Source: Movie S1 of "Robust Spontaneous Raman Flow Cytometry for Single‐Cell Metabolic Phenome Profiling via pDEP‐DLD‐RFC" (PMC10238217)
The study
The authors build a chip through which suspended cells flow past a laser, so that a Raman spectrum can be taken from each cell without labels. Electrodes on the chip floor apply dielectrophoresis (DEP), a force on cells in a non-uniform electric field. They test the system with beads, yeast, microalgae, bacteria and human cancer cells.

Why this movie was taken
It is part of the basic description of the chip, before any Raman measurements. It is a single greyscale view of cells in the loading channel, with no fluorescent marker. The floor carries an array of sloped, transparent indium tin oxide electrodes, arranged symmetrically and meeting at an angle. The printed label, DEP-OFF or DEP-ON, gives the state of the field; the text cites 18 volts peak to peak at 1.0 MHz. The cell type is not stated for this movie; the paper uses 1 MHz for yeast, E. coli and cancer cells. Flow direction and frame interval are not given. Scale bar 100 µm.

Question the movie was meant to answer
Does switching the electric field on change where the cells are in the channel and how they move, and if so, how?

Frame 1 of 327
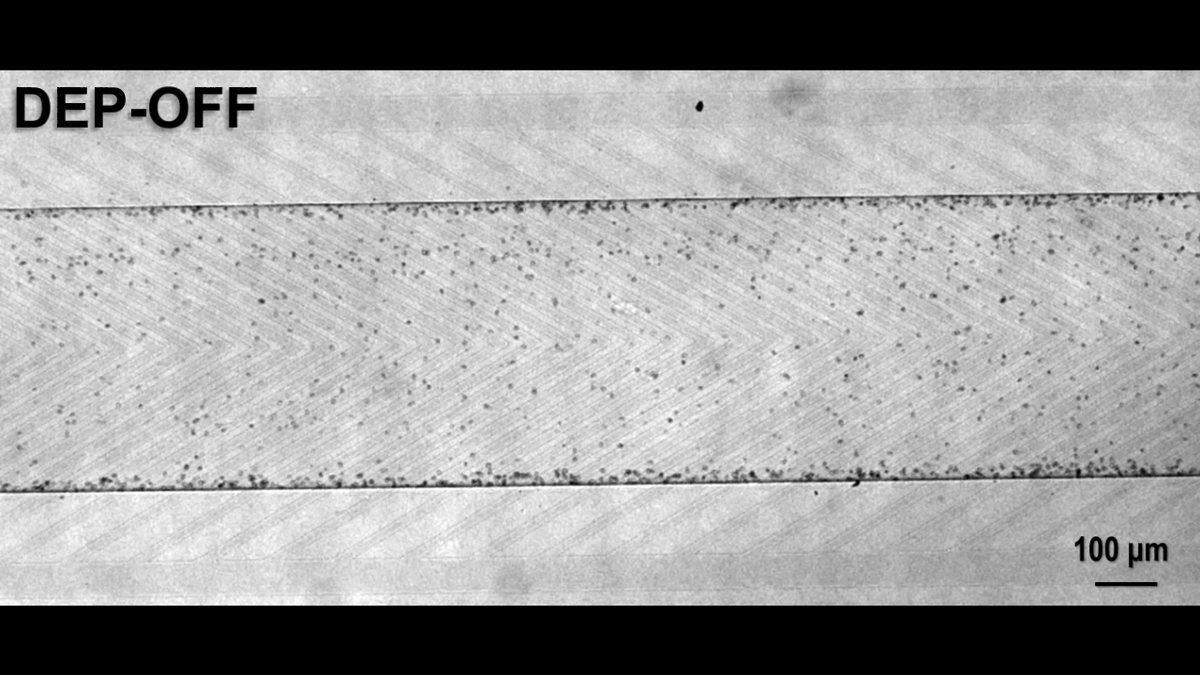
The system is a suspension of single cells carried by liquid through a channel roughly 450 µm wide, over transparent electrodes whose slanted arms meet at the midline as a row of chevrons. The cells are small rounded bodies, seen unlabelled by their own refraction and absorption. At roughly 5–8 µm across they are far too large for E. coli and small for most cancer cells, so they are probably yeast.

With the field off, drag, gravity and contact with surfaces should govern where the cells go. In an alternating field each cell becomes an induced dipole. At about 1 MHz the field begins to pass the insulating membrane, so the conductivity of the cytoplasm relative to the medium helps decide whether the cell is drawn to electrode edges or repelled from them. Combined with flow, slanted edges could steer cells sideways, and the movie tests whether they do.

Under DEP-OFF the cells are dispersed across the channel, with no file along the chevron tips and no consistent lining up on the electrode arms. Many crowd both side walls, perhaps because flow is slowest there or because cells adhere, or as a leftover of earlier loading. One frame cannot show whether any of them are moving.

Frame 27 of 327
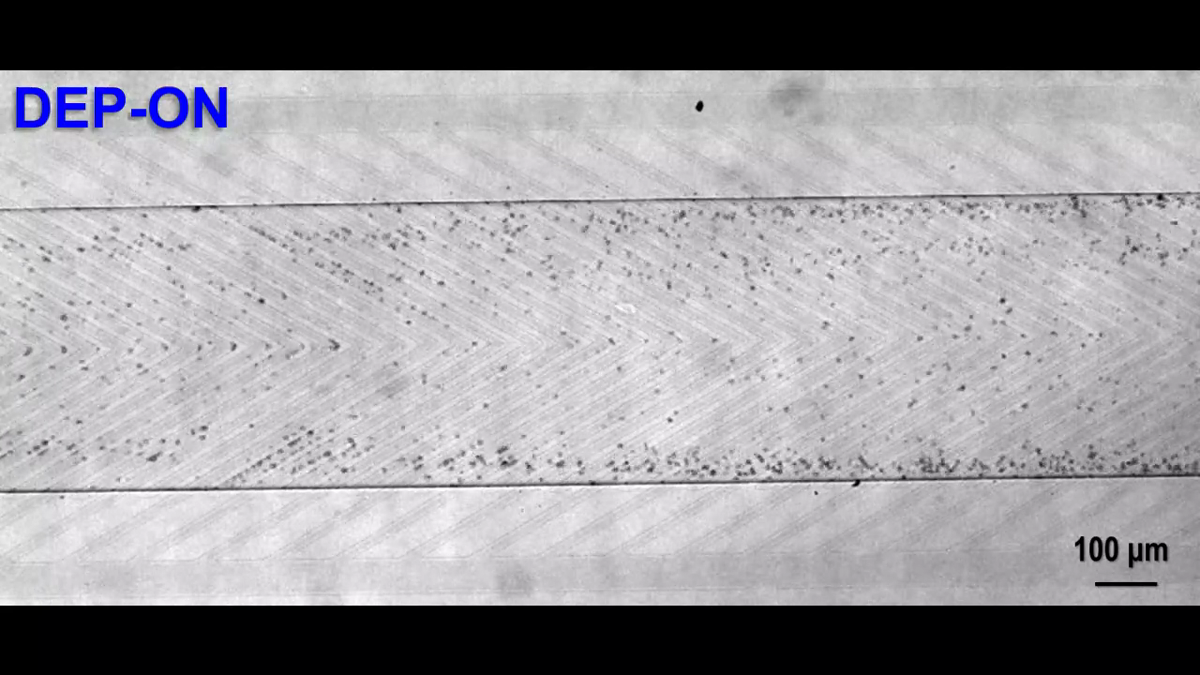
The field now steers cells that the liquid had simply been carrying. Before the switch, cells were moving along the channel, including those in the wall crowds, which persisted although their members advanced by roughly 20–45 µm per frame. After DEP-ON, cells peel off both walls and form slanted rows parallel to the electrode arms, and small dark groups appear at chevron tips on the midline. At one end of the view the walls are soon almost bare, whereas toward the other end cells still lie near them in a looser band.

Each polarised cell probably feels a force across the electrode edges that resists crossing them, while drag pushes it along the slanted arm toward the tip. Upstream cells now advance only about 5 µm per frame, which is too slow for flow alone to have emptied the walls there. Their outer margin has also shifted about 40 µm inward, against only a few micrometres at the far end. Clearing therefore starts upstream mainly because the sideways push is stronger there. The rows alone do not show whether cells are attracted to the edges or repelled into the gaps.

The motion before the switch and the prompt release argue against adhesion for most wall cells; isolated bodies that stay fixed throughout are probably stuck.

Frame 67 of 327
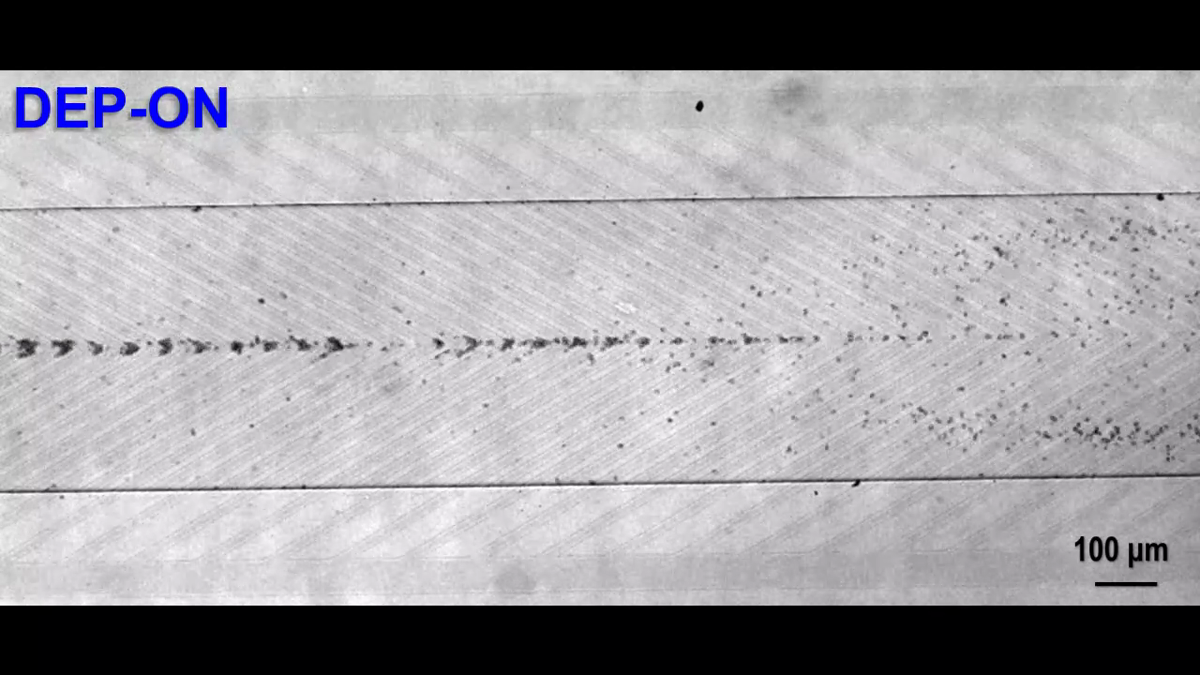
The two wall populations have now merged into one file on the midline along more than half the view, while toward the other end they remain two bands closing inward. Cells move along the slanted arms toward the tips, and the cleared zone spreads the same way. Drag explains the direction, but the far-end cells move inward only about a quarter as fast as the upstream cells did, while advancing along the channel about twice as fast. That points to a weaker hold there.

At the midline the cells do not simply pass through. Groups stay at successive chevron tips, about 55 µm apart, and grow as cells arrive from both sides. There the two arms' sideways pushes should cancel, leaving a force that opposes the flow and holds most cells for a time. The hold is leaky: as the groups swell, single cells and small clusters slip off one tip and travel to the next. Neighbouring induced dipoles may also attract one another, packing the piles. Either attraction to or repulsion from the edges could still do this.

One persistent gap in the file may mark a weaker electrode or fewer cells feeding those tips. Isolated cells that have not moved are probably stuck to a surface.

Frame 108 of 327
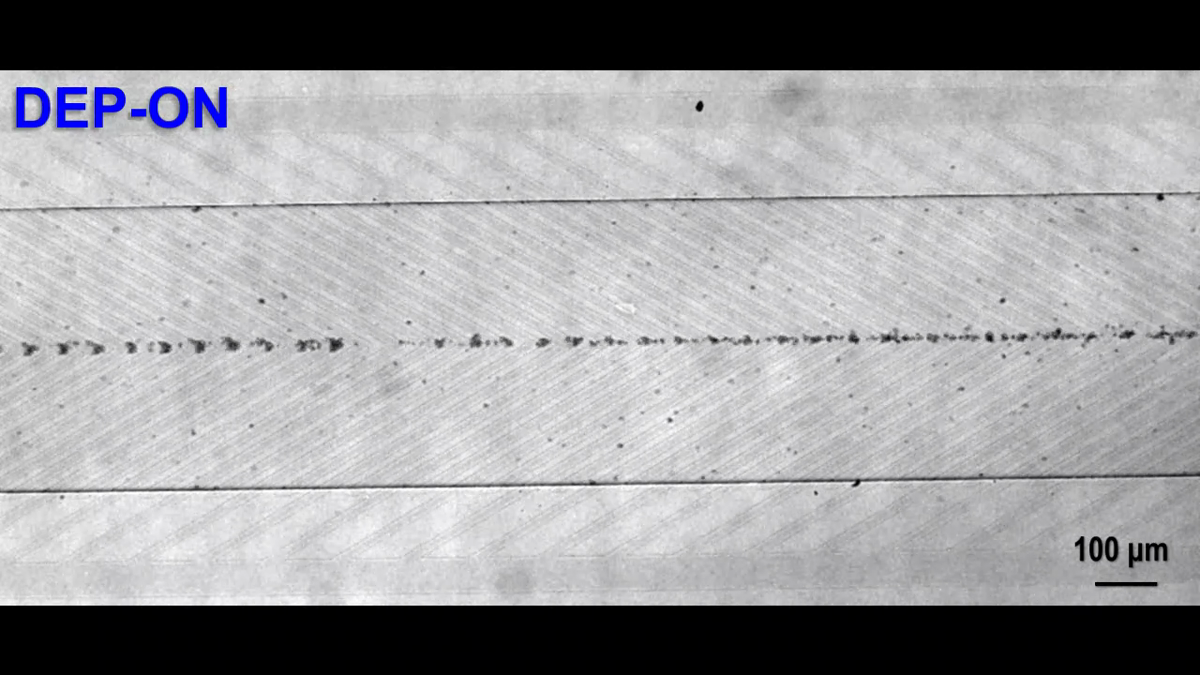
The electrodes have now gathered nearly all the mobile cells onto the midline. The last two bands slid inward and downstream and closed at the far end of the view, leaving one file along the whole channel. The walls do not refill, so cells entering are either few or already focused upstream. The scattered bodies that remain off the line keep their places and are probably stuck.

The leak from tip to tip now outweighs supply upstream. Clumps still sit at the same tips, but their sizes change, the upstream ones have shrunk, and the densest stretch of the file has shifted downstream. Cells probably wait at a tip until drag, perhaps helped by crowding from behind, carries them over the edge to the next. In another chip with chevron electrodes, whose tips were rounded to weaken the field, cells drawn to the electrode edges likewise slid to the tips and were released there (PMC6853802).

The gap persists while the file beyond it thins from its upstream side, so cells may cross it quickly or few may be getting through.

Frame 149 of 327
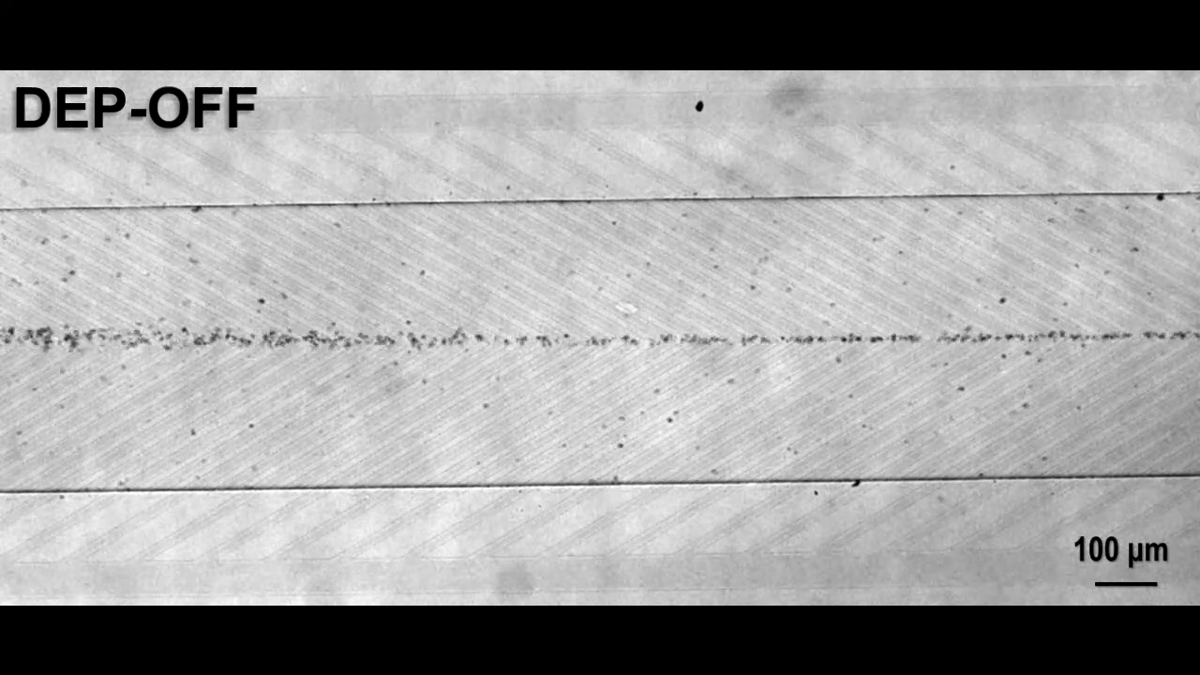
Removing the field releases the cells from the chevron tips, and the liquid carries them freely again. While the field stayed on, the midline file kept its spacing, with clumps re-forming at the same tips and a few cells crossing the persistent gap. This favours quick passage there over a block. About five frames after the label turns to DEP-OFF, clumps along the file let go together and loosen into a nearly continuous band that spans the gap. A pale cell that had sat motionless near one wall since early in the field-on period leaves at the same moment. Field-induced forces, not adhesion, therefore held both.

The released file creeps at about 15 µm per frame, while cells newly arriving beside it travel at 50 µm per frame or more. Liquid is slowest next to a surface, so the tips probably held their cells against the floor. That favours attraction to the electrodes over repulsion, which should lift cells into faster liquid.

The cells do not spring back to the walls, because nothing pulls them there, and laminar flow mixes little sideways. The upstream band is wider mainly because a looser stream is entering: the amount of cell material there has risen by more than half, while the downstream file barely broadens. A few new off-axis cells near the upstream end suggest that unfocused cells are beginning to enter.

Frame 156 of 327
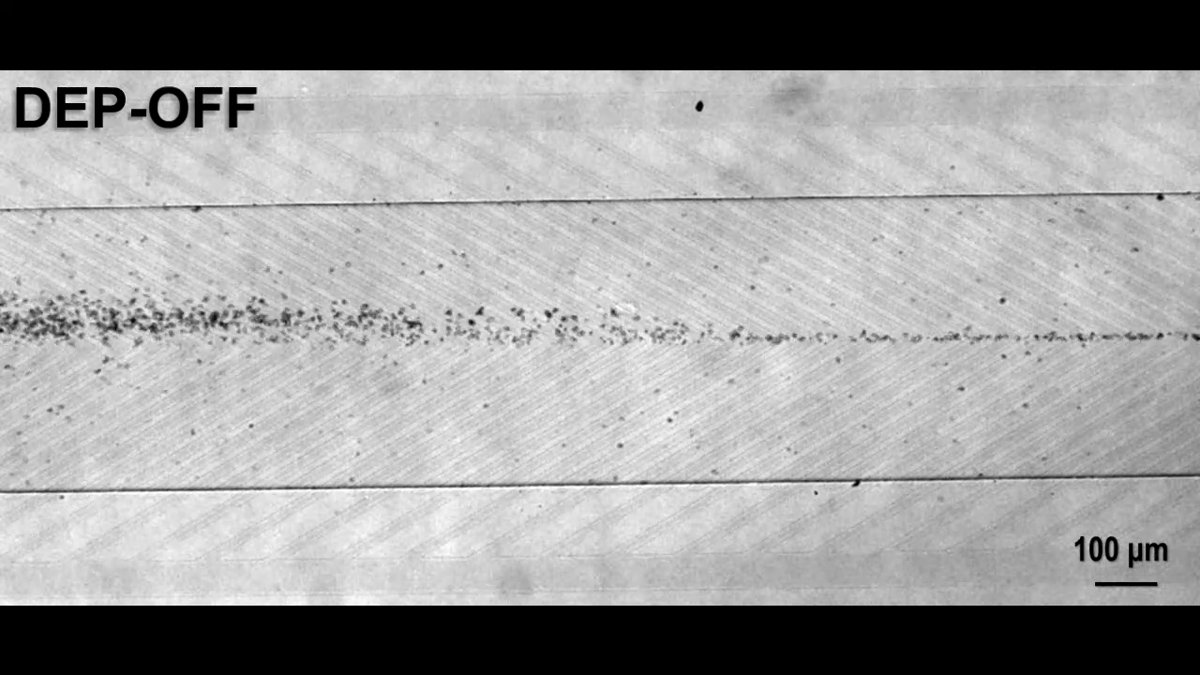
With the field off, the liquid is carrying a thicker stream of cells in from upstream, and nothing herds them back onto the chevron tips. The band at the upstream end grows to roughly 90 µm wide and much denser, and its leading edge moves about 700 µm downstream, while the file ahead of it stays thin.

The amount of cell material in the upstream quarter roughly triples, so most of the added cells must have entered from outside the view. They were probably gathered or slowed by electrodes upstream, or only partly focused when the field stopped. The stream's cells reach about 100 µm per frame, while the old file still creeps at about 15, so the newcomers probably ride higher in the channel and overtake cells close to the floor.

The new stream lies off the electrode midline, toward one wall, which could reflect uneven supply from the two sides or a flow path not aligned with the tips. Scattered cells now travel outside it on both sides, but the walls remain sparse, so the original distribution has not returned.

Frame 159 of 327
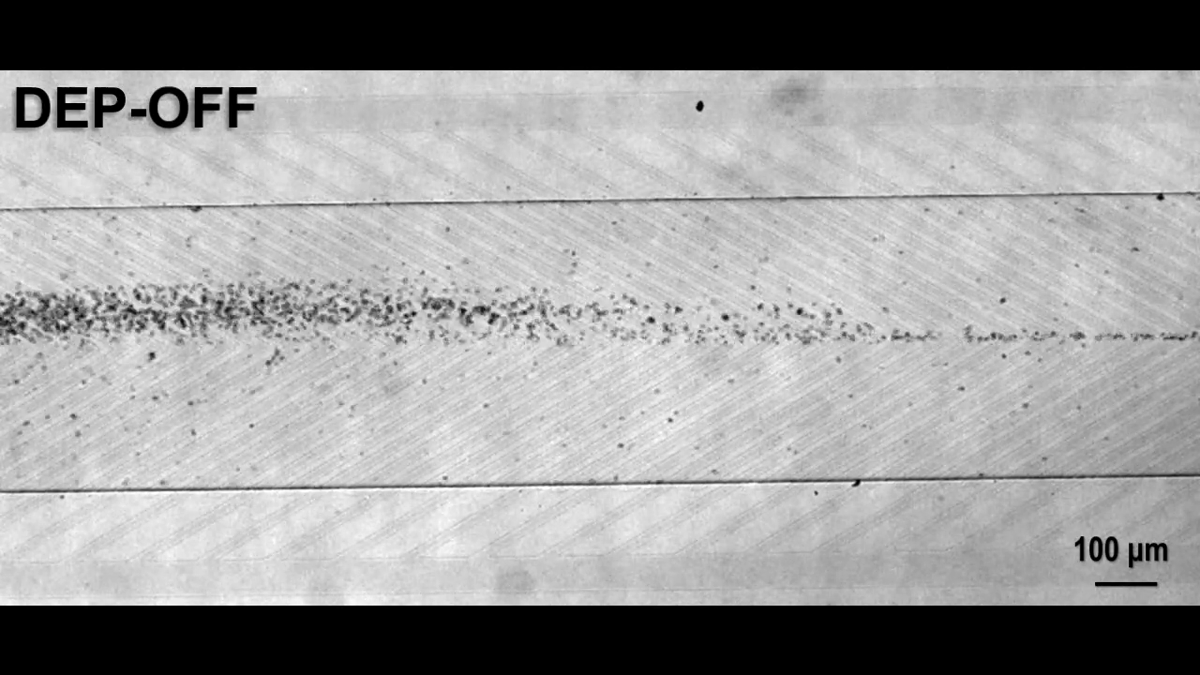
With the field still off, the flow carries the cell-rich stream from upstream further along the channel. Its front advances about 300–380 µm, and the upstream band thickens to roughly 110 µm. Small clusters within it shift about 100 µm per frame without stopping at the chevron tips, so the electrodes no longer slow them measurably.

The incoming cells lie mostly to one side of the midline, while part of the old thin file persists along the band's other margin. The stream therefore seems to slide in beside the released file rather than push it aside, as expected in laminar flow. One cluster off to the other side appears to travel more slowly than the band. Cells at different heights would move at different speeds, which could also draw out the tapered front, but this view cannot resolve height.

A few isolated cells do not move as others pass, supporting the idea that they are stuck. The walls remain sparse.

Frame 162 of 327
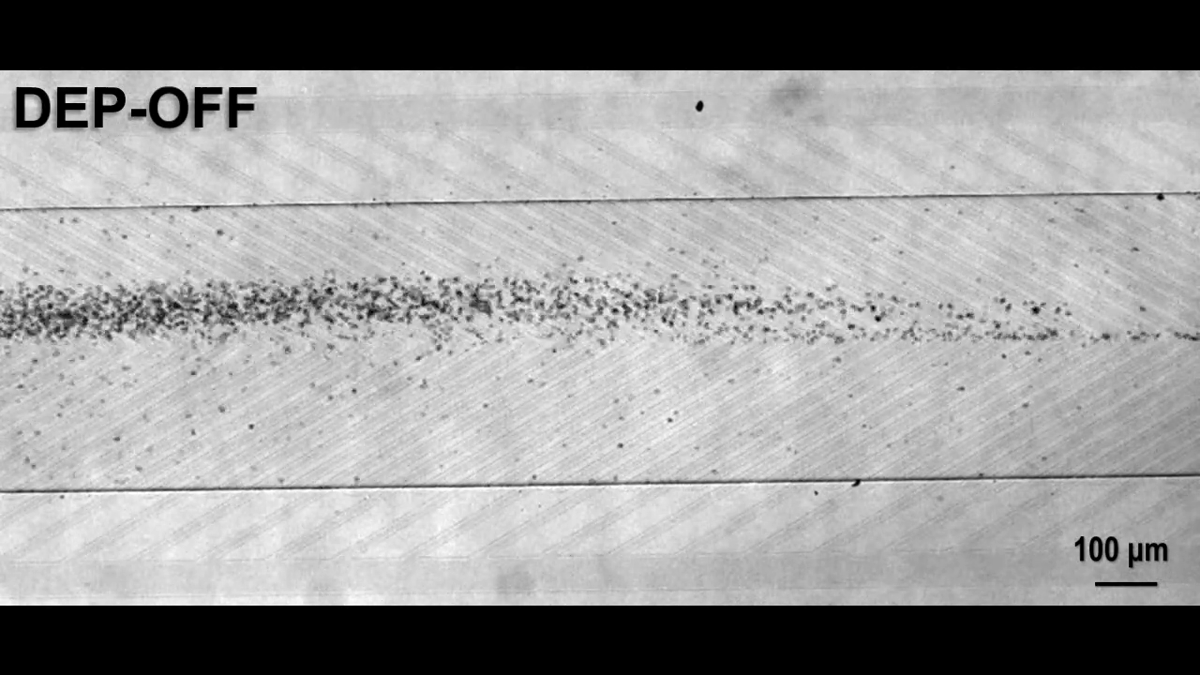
With the field still off, the flow keeps pushing the cell-rich stream along the channel, and the view fills with cells entering from upstream. The front advances roughly 340 µm, or a little over 100 µm per frame, and a compact clump inside the stream covers a similar distance in one frame. The front therefore moves mainly by transport with the liquid, not by cells spreading.

The band fills in downstream but hardly widens beyond about 110 µm, as expected where laminar flow carries cells along neighbouring streamlines with little sideways mixing. Its narrow, sparse leading end is probably drawn out by cells travelling at different speeds.

That clump stays together as it passes over the chevron tips, so some cells may adhere to one another without the field, although overlap at different heights could look the same. Remnants of the released file persist along the band's margin, and the walls stay sparse.

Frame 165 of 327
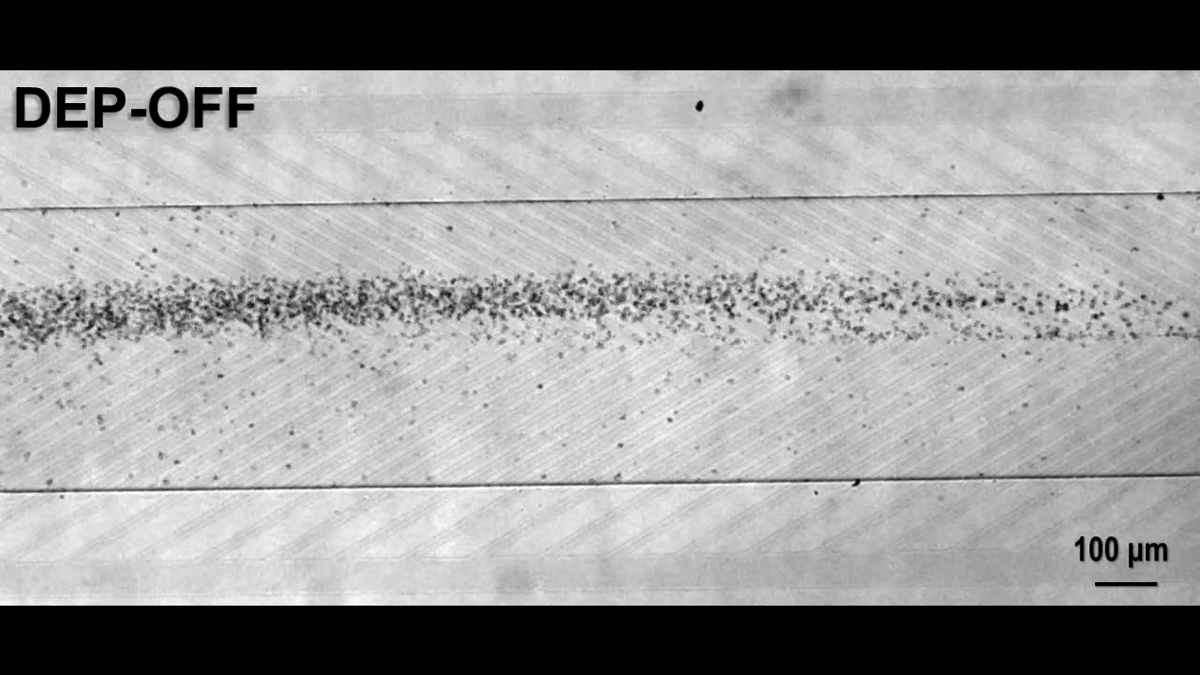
With the field still off, the flow has carried the cell-rich stream past the far end of the view, so cells newly arrived from upstream now extend along the whole visible channel. A compact group of dark cells moves about 390 µm over the interval, roughly 100 µm in an ordinary step and twice that in one step that probably skips a frame, without pausing at the chevron tips. The group stays together, which again suggests that a few cells adhere or travel at the same height.

Downstream, the stream fills in behind its sparse leading end. A cell-poor strip still partly separates the main lane from the cells along the midline margin, where the old file ran. Such persistence fits laminar flow with little sideways mixing.

More scattered cells now appear near both walls at the upstream end, probably the first of a less focused supply. Several isolated cells farther downstream do not move as the stream passes, so not all scattered cells are new arrivals.

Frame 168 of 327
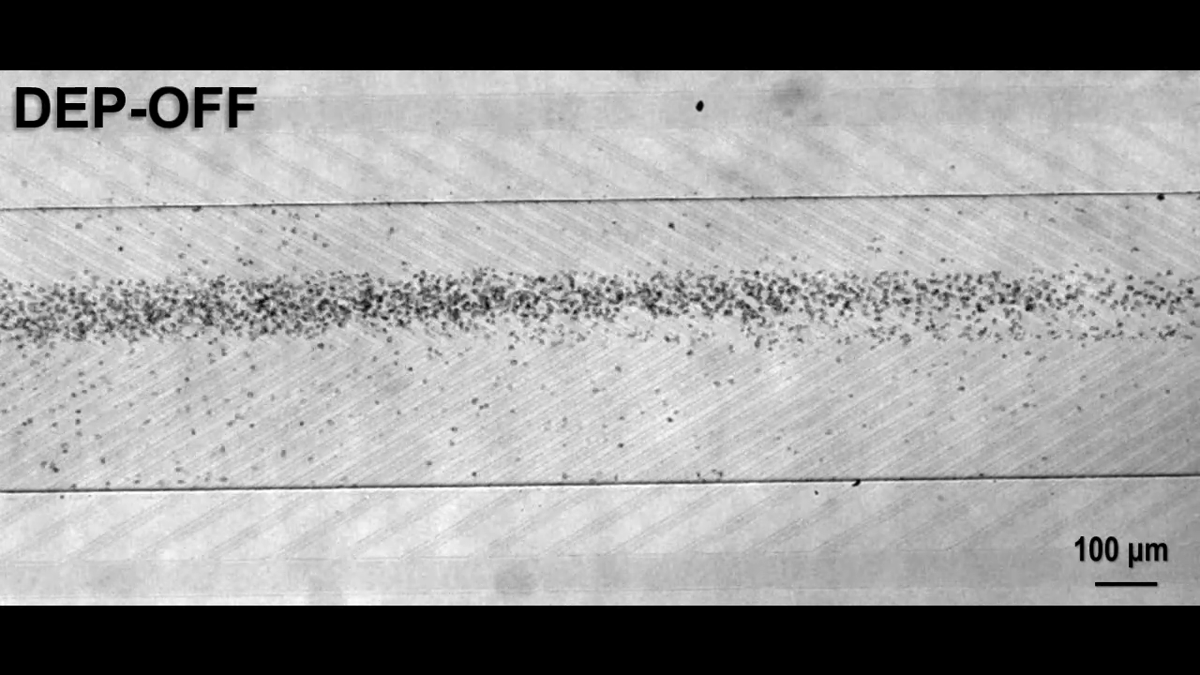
With the field still off, the flow is carrying the densest part of the cell-rich stream downstream and bringing a more dispersed supply in behind it. At the upstream end the band loosens, so single cells are easier to tell apart. Farther downstream the band fills in, and scattered cells become more numerous on both sides. The stream is probably a finite batch gathered upstream while the field was on, with cells that were never focused now following it.

The scattered cells travel at very different speeds. One dark cell between the band and a wall moves about 350 µm, while a small group nearer the inlet covers only about 160 µm along a similar lane. This supports the idea that cells ride at different heights, with slower ones nearer the floor or ceiling. Both take a doubled step midway, which suggests a skipped frame rather than a cell response. A few cells stay fixed, and neither group drifts toward the midline.

